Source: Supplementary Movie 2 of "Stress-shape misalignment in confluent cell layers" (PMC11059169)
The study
The authors measure cell shape orientation and the axis of contractile stress in confluent MDCK (dog kidney epithelial) layers, and build a continuum active nematic model in which these two axes are separate fields.

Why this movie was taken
It shows the model, not filmed cells; Supplementary Movie 1 is the tissue counterpart. The MDCK simulations use a square box with periodic boundaries. Short black lines: local cell shape orientation. Colour: angle between the shape axis and the axis of contractile stress; red, below 45° (called contractile); blue, above 45° (called extensile). Yellow symbols: +1/2 topological defects; green three-armed symbols: −1/2 defects, both in the shape orientation field. Single panel. Printed clock from 0 to 750 min over 51 frames, about 15 min apart if evenly spaced; simulation time and length were converted to real units by matching to experiments. Scale bar 45 µm.

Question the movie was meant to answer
How are the red and blue regions and the defects arranged in the model, and what do they do over time?

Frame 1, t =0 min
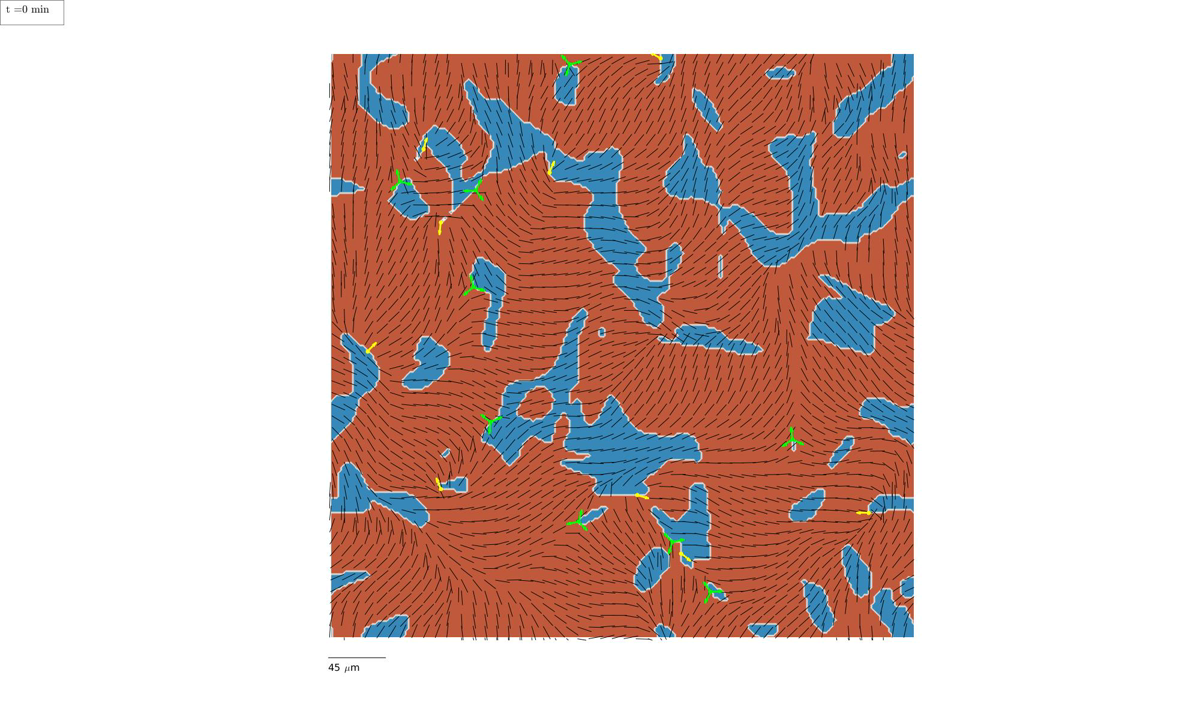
The system here is a model of a confluent MDCK epithelium, so no actual cells are shown. In the living layer, actomyosin makes each cell contractile and cadherin junctions pass the tension to its neighbours. Cell shape reflects neighbours' pulling and tissue flow as well as the cell's own contraction, so a cell's long axis need not match its main axis of contractile stress. The model gives each axis its own field. Where they lie within 45° of each other, the tissue pulls inward along its long axis (contractile); beyond 45°, it pulls across it and so behaves as extensile. The movie tests how these regions and the shape defects are arranged and whether they last.

The clock starts in an already disordered state, probably after a run-in. Most of the layer is contractile, with shape axes aligned over many tens of micrometres. Extensile patches form a scattered minority, from specks to branched domains over 100 µm long. I count about nine +1/2 and nine −1/2 defects, the balance periodic boundaries require. Many lie on or beside extensile patches, often at their edges, yet several large patches contain none, so a defect is not needed everywhere the axes disagree. One frame cannot show which comes first.

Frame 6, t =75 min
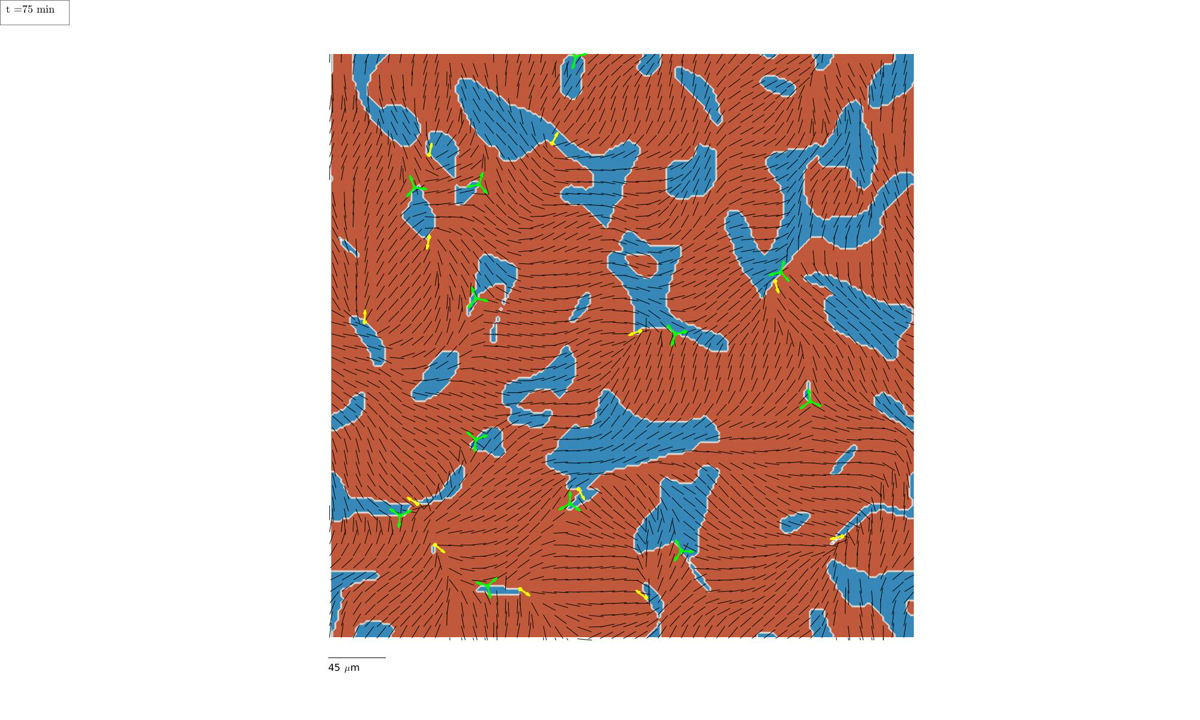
The model layer is turning over its shape defects faster than its overall pattern, and extensile patches come before new defects. Four pairs form in 75 min, each on or at the edge of an existing patch: at the end of a central strip by 15 min, at two lower-left sites by 45 min, and at the tip of the V-shaped domain by 75 min. One lower-left patch grew from specks into a strip over about 30 min before its pair appeared. This gives the order the first frame could not, though not causation. Where stress pulls across aligned cells, bending of the alignment probably amplifies until it breaks.

One pair annihilates between 15 and 30 min, so the count rises from nine to about twelve of each sign. Beneath the large central domain, a +1/2 defect has moved almost onto a −1/2 and will probably annihilate. Extensile domains split, merge and shrink, but contractile tissue remains the majority.

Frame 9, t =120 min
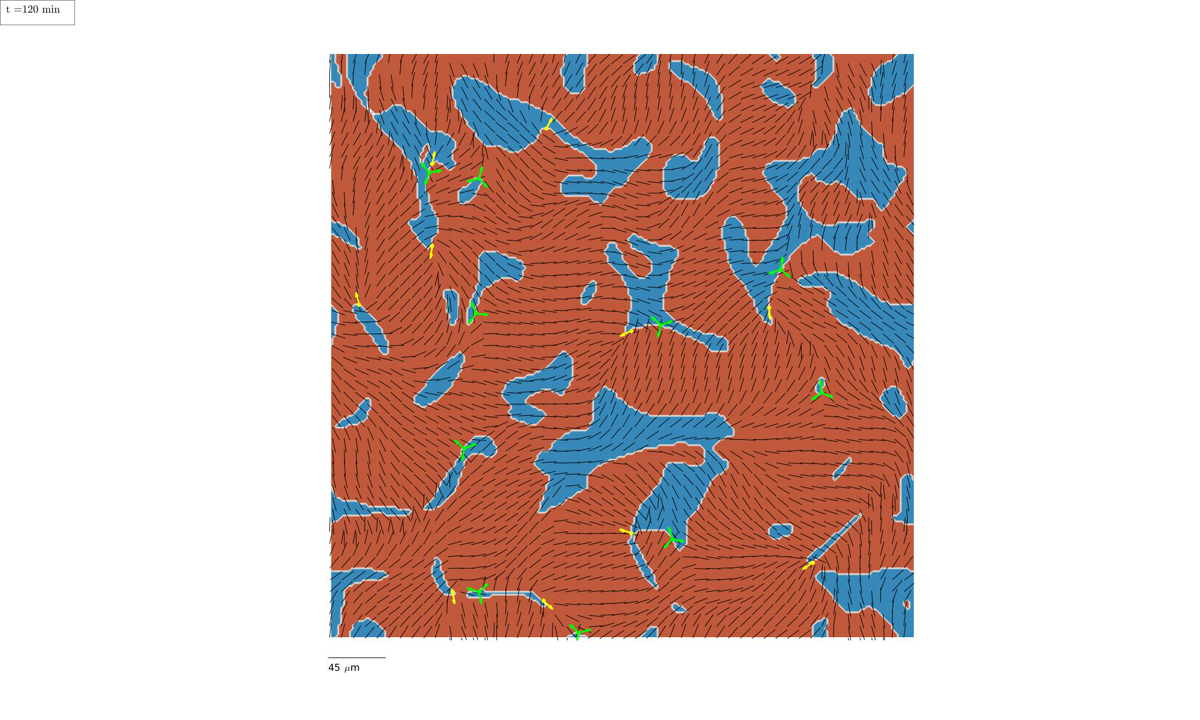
The model layer is now losing defects faster than it makes them. The pair beneath the central domain annihilates as expected, between 90 and 105 min, and a lower-left pair is gone by 90 min. With no new pairs visible, the count falls from twelve to about ten of each sign. The upper-left −1/2 and +1/2 are closing and will probably annihilate too. The extensile lobe that held the central pair remains, so disagreement between the axes can outlast the defects.

The +1/2 defects are more mobile than most −1/2s. One runs about 50 µm to the lower central patch, and the V-tip pair separates mainly by its +1/2 leaving. Narrow extensile strips trail several of them, and the strip between one lower-left pair lengthens as its members part. Extensile tissue therefore both precedes defects and lines their tracks, probably because a passing +1/2 rotates cell shape faster than the stress axis can follow.

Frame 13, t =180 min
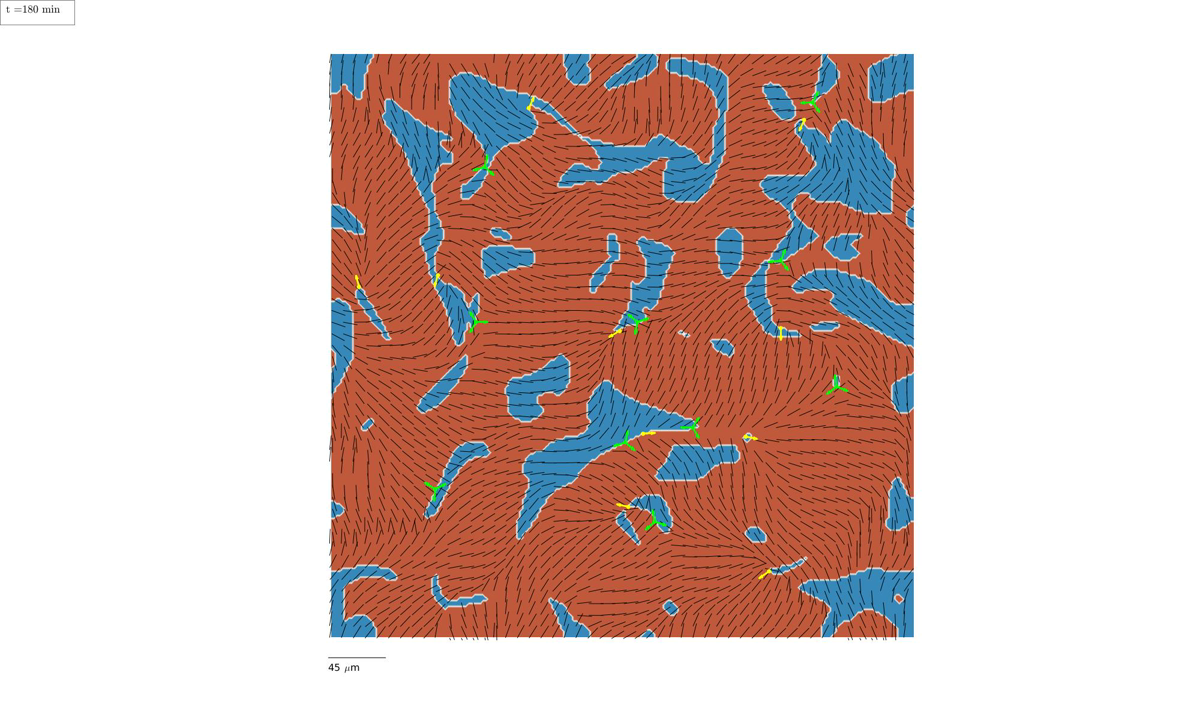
The model layer now balances defect loss against renewal: three pairs annihilate and three form, leaving about ten of each sign. The upper-left pair goes by 135 min, as expected, and two pairs near the lower edge follow by 165 and 180 min. Extensile strips remain where they met, so the stress axis probably relaxes more slowly than cell shape.

All three births again occur on existing extensile tissue: one at the tip of the large central domain by 165 min, another along its lower edge by 180, and a third at upper right, where a thin extensile thread had appeared about 30 min earlier. The tip pair moves about 45 µm apart by 180 min, and the tissue between its members becomes contractile. Here the defects erase extensile tissue, probably because their separation turns cell shape back toward the stress axis. Defects can therefore resolve a mismatch as well as leave one behind.

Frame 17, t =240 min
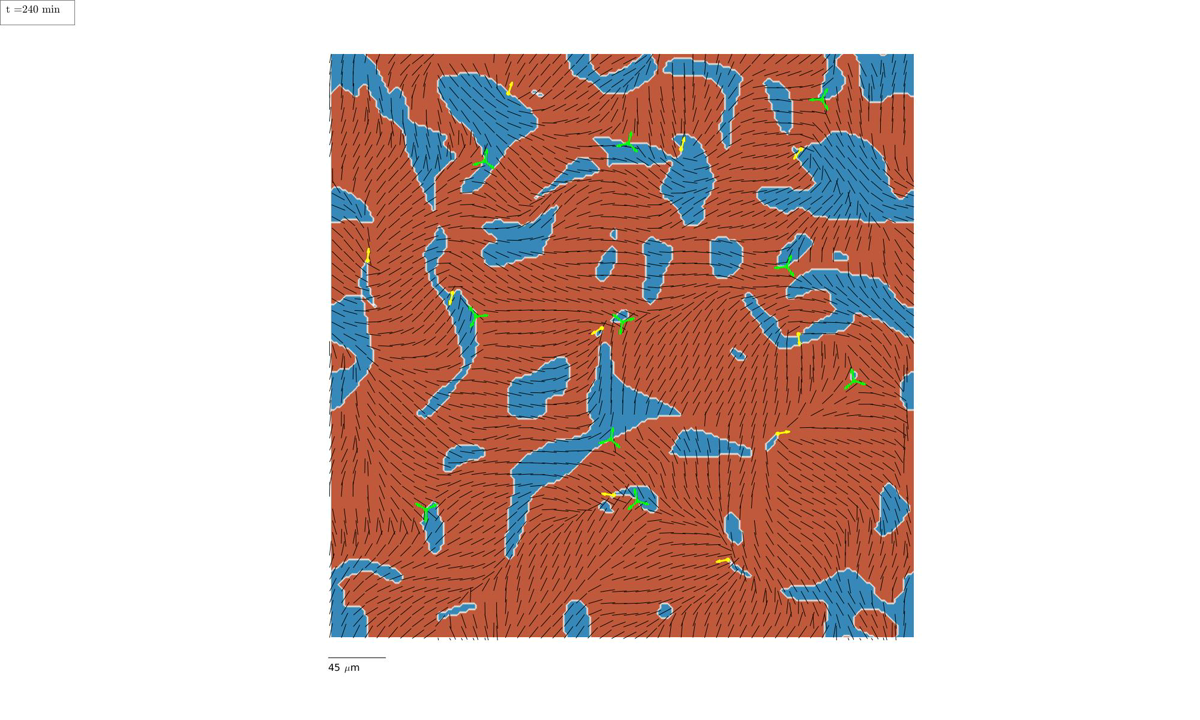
The model layer keeps a steady ten defects of each sign, with one annihilation and one birth, both between 195 and 210 min. The +1/2 born on the lower edge of the large central domain does not return to its own −1/2. It runs along the edge and annihilates with the −1/2 at the domain's tip. Its original partner stays behind, so the negative charge has effectively jumped back along the domain by partner exchange.

The birth is again on existing extensile tissue, in the top central band. Its members are about 40 µm apart by 240 min, and the neck of the band between them thins without breaking, so here separation has not erased the mismatch. The upper-right pair parts from about 18 to 46 µm, while the left-hand pair halves its gap and will probably annihilate. The central domain extends a narrow arm toward a slow +1/2 just beyond its tip, closing the gap from about 38 to 11 µm. Extensile tissue can therefore grow toward a defect as well as trail behind one, probably because cell shapes are already bent there.

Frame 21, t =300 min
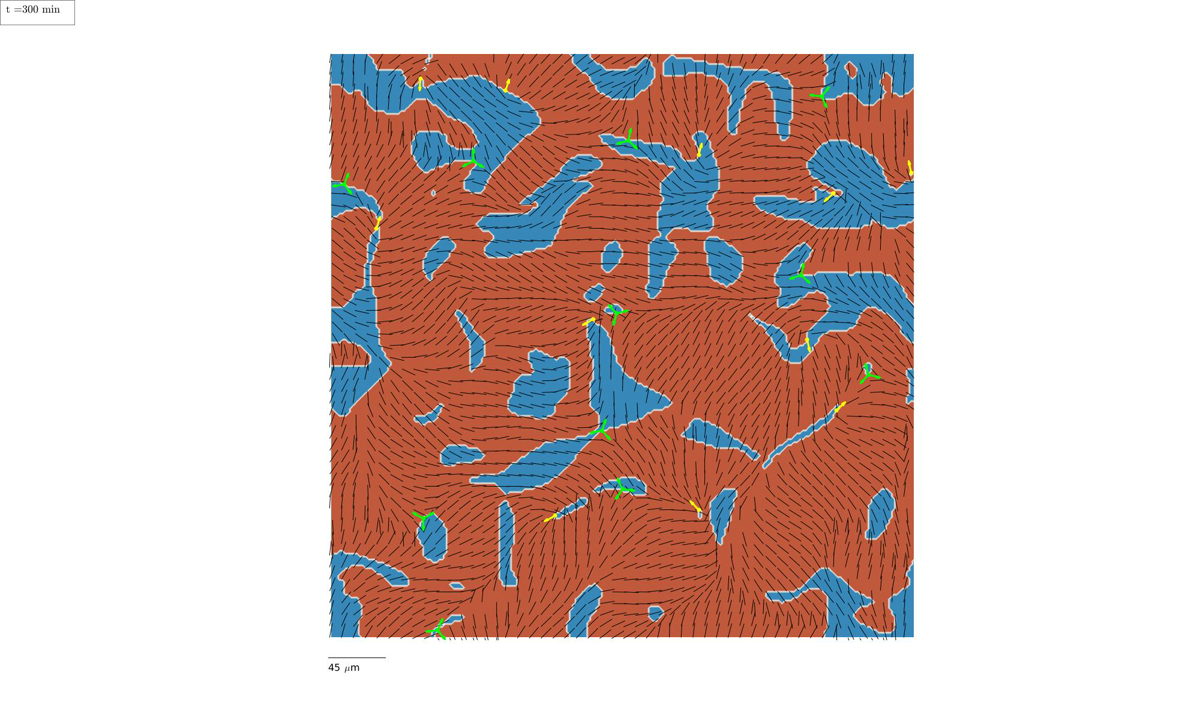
The model layer makes two defect pairs and loses one, raising the count from ten to eleven of each sign. The left-hand pair annihilates between 255 and 270 min, as expected, and the extensile strip that held it then thins and breaks up. Both births again occur on or beside existing extensile tissue, across the periodic boundaries: one at the thin lower-edge strip by 285 min, its +1/2 emerging at the top, the other on the domain spanning the left and right edges by 300.

Three +1/2 defects each travel about 50 µm, roughly 0.8 µm/min, while −1/2s shift much less. All three run tail-first, away from the head where cell shapes arch around the core, as expected where contractile tissue propels them; extensile stress would drive them the opposite way (PMC9929493). Two draw out lengthening extensile strips; the lower-right one leaves a beaded trail that is contractile again by 300 min. A wake therefore probably lasts only until stress and shape axes realign. At upper right, another +1/2 cuts a contractile notch into a large extensile domain. As extensile tissue surrounds it, it stops running tail-first and moves sideways and partly head-first, probably because the local stress now acts across the cells. The right-hand runner has halved its distance to a −1/2 and will probably annihilate.

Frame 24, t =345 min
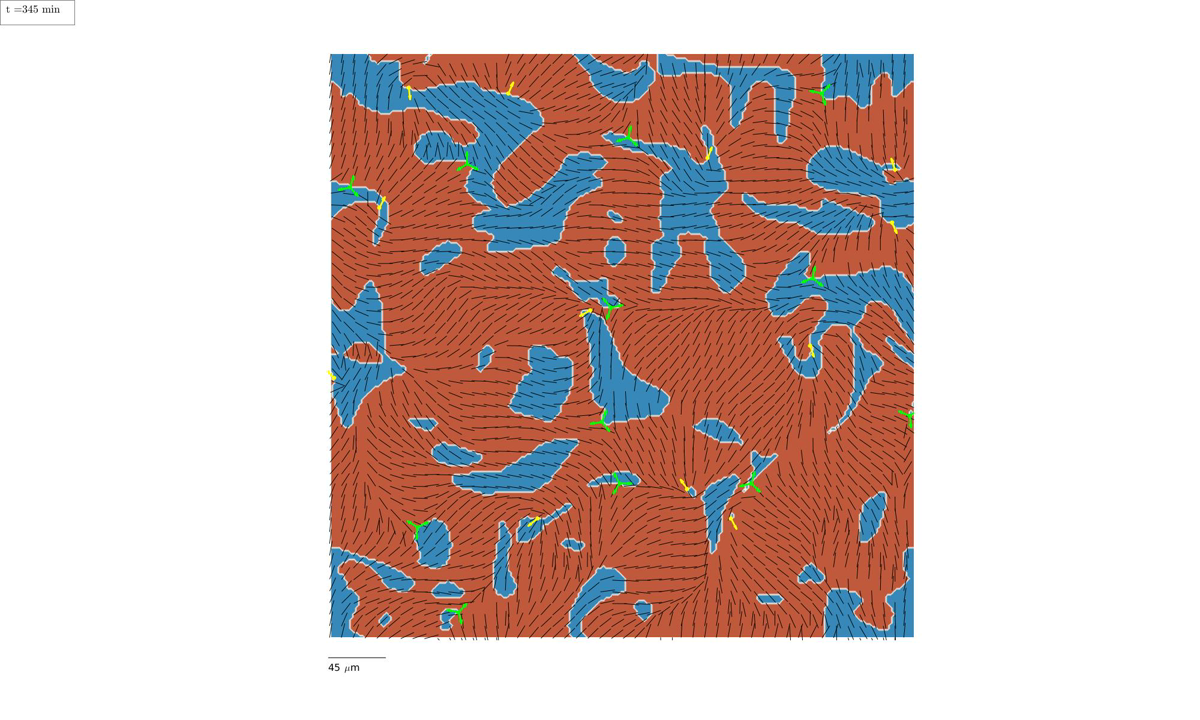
The model layer gains three defect pairs and loses two, so the count peaks near 330 min and settles at about twelve of each sign. The right-hand runner annihilates with its −1/2 after 330 min, as expected. The far end of its extensile wake has by then extended backward, away from the runner, along a line where cell shapes bend sharply: specks appear there at 315 min, and a new pair by 330. A wake can therefore become the site of the next birth, probably because its mismatch lets bending build up again.

At upper right the notch-cutting +1/2 is relayed: a pair forms ahead of it in the extensile domain by 330 min, it annihilates with the new −1/2, and the new +1/2 remains. Contractile tissue now divides that domain. The third pair arises at the edge-spanning extensile domain, its −1/2 visible at the right edge by 330 and its +1/2 at the left by 345.

The left-hand strip breaks up as the +1/2 at its upper end drifts back toward a nearby −1/2, so those two may annihilate.

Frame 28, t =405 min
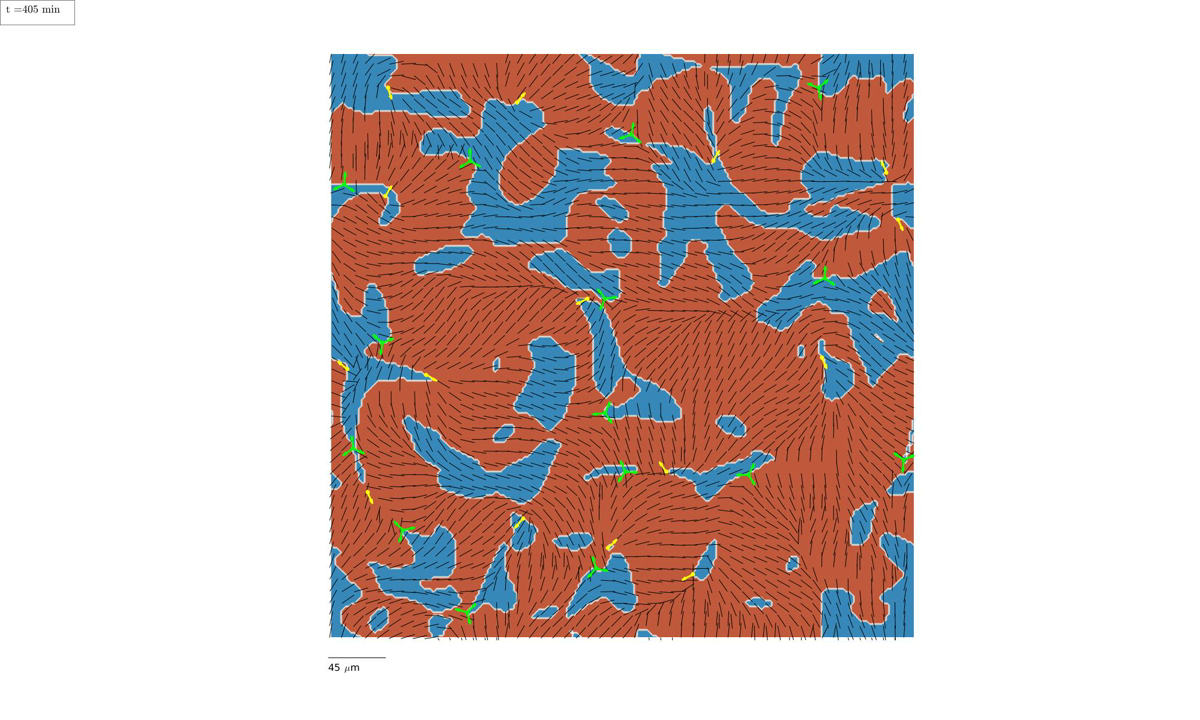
The model layer makes three defect pairs and loses none, raising the count to about fifteen of each sign, the most so far, while extensile tissue spreads from about 21% of the layer at 240 min to 28% at 405. Births again fall on or beside existing extensile tissue: one in the left-edge domain by 360 min, around a contractile hole already there; one at the tip of the lower central patch by 390; and one along a thin downward extension of the left-edge domain by 405, preceded by specks. That last pair is already nearly 40 µm apart when first seen, so defects separate fast at first. The first pair parts more slowly, its +1/2 drawing out an extensile arm. More misaligned tissue probably offers more places for cell alignment to break.

A lower central +1/2 cuts its extensile patch in two by 375, then advances about 35 µm in the last 15 min, possibly via an unseen relay. The right-edge −1/2 also drifts about 35 µm, so −1/2s are not always nearly fixed. The predicted left-hand annihilation has not happened: closeness alone does not guarantee it.

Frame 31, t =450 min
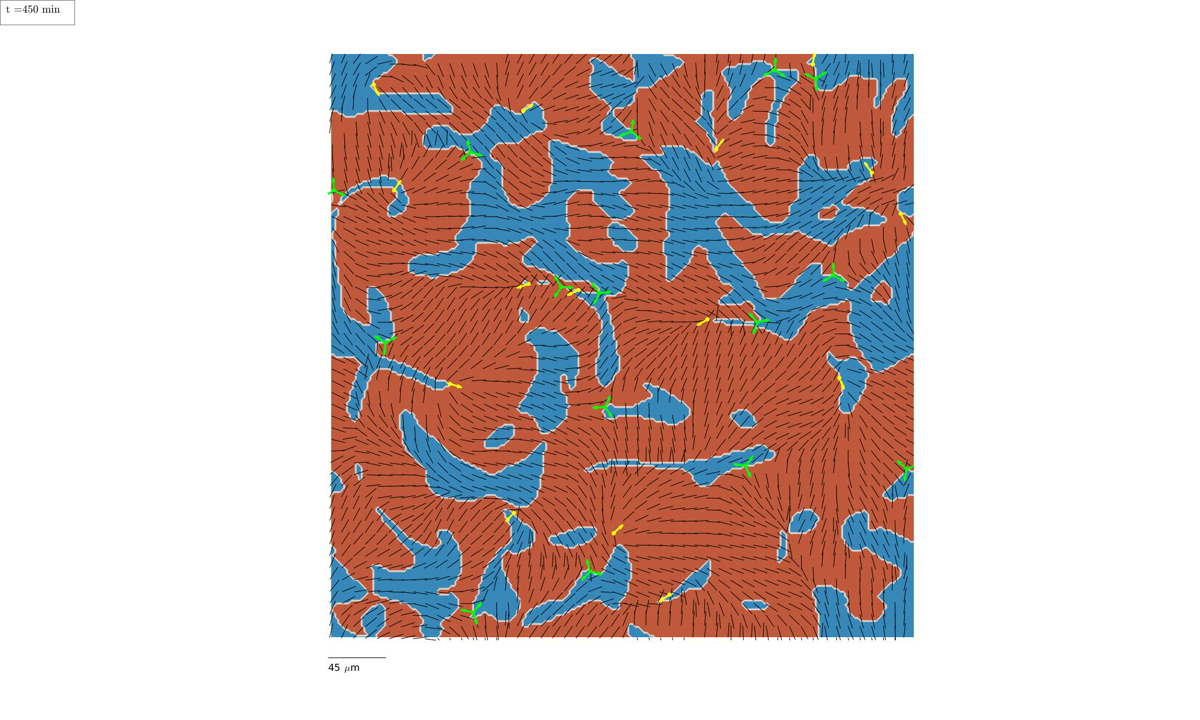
The model layer still makes defects about as fast as it loses them: I count four births and four annihilations, leaving about fifteen pairs. At the left edge, the +1/2 born by 405 min annihilates with the −1/2 below it by 420. Its abandoned partner reaches the +1/2 above through a relay: a pair appears between them by 435, and all four are gone by 450. At lower centre, a +1/2 meets its neighbouring −1/2 by 435, leaving a continuous extensile strip that persists at 450.

Right of centre, an extensile thread appears at 420 and carries a pair by 435, its members about 40 µm apart by 450. Another pair forms on the upper-right extensile arch by 420; its +1/2 now nears an older −1/2 and may annihilate. The latest birth, beside the central domain, is less clear-cut: that spot looked contractile but sharply bent at 435. A precursor could have been missed between frames, but bending probably matters more than patch size.

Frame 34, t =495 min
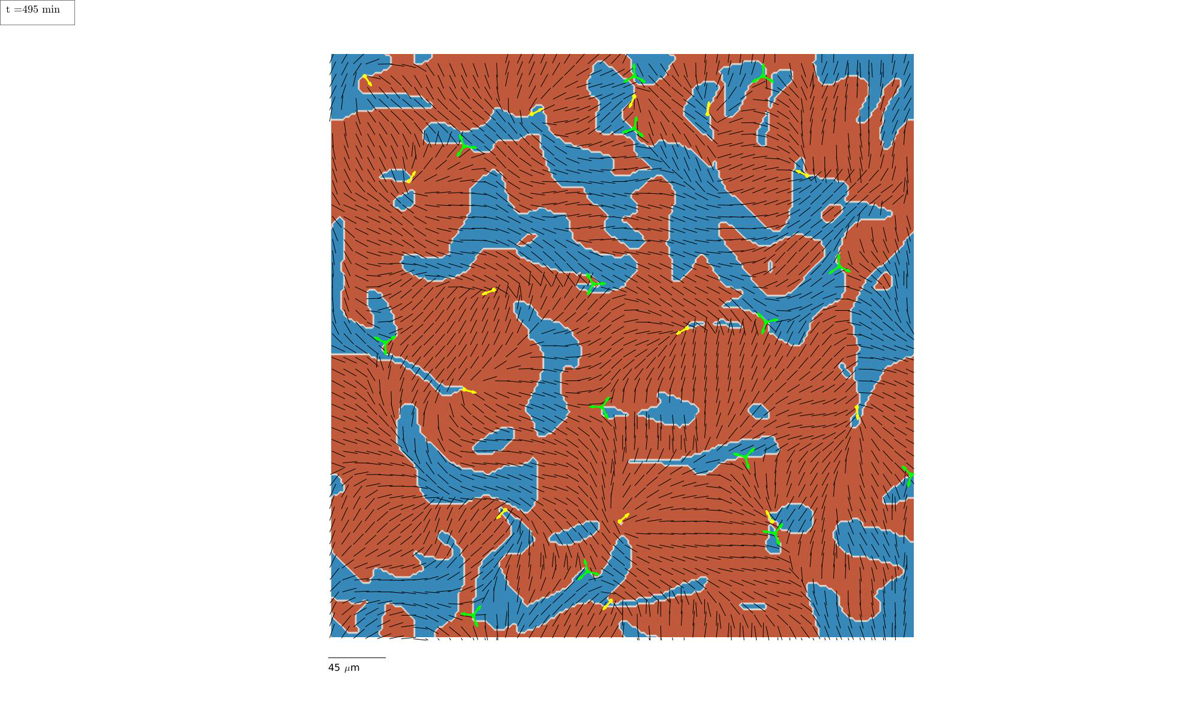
The model layer loses slightly more defects than it makes: three births and four annihilations leave about fourteen pairs. By 465 min the threatened top-right pair has annihilated. Beside the central domain, the +1/2 caught between two −1/2s has cancelled one of them, and the outer +1/2 retreats through tissue that stays contractile. The left-edge −1/2 crosses the periodic boundary, meets the right-edge +1/2 and is gone by 495; the small extensile patch there vanishes too, so here mismatch and defects resolve together.

All three births fall on existing extensile tissue. One, at upper right, relays a +1/2 about 45 µm in 30 min. Another, at top centre, leaves its +1/2 between two −1/2s, still unpaired after 30 min. The third appears at lower right by 495, where two patches had merged by 465.

The lowest +1/2 advances about 30 µm in 15 min, then slows, drawing out an extensile strip. The central domain's downward strip, which hangs from the surviving −1/2, thins and breaks just below it once the caught +1/2 has gone, and disappears by 495 while that −1/2 stays. Extensile tissue can thus realign without its adjoining −1/2 being removed.

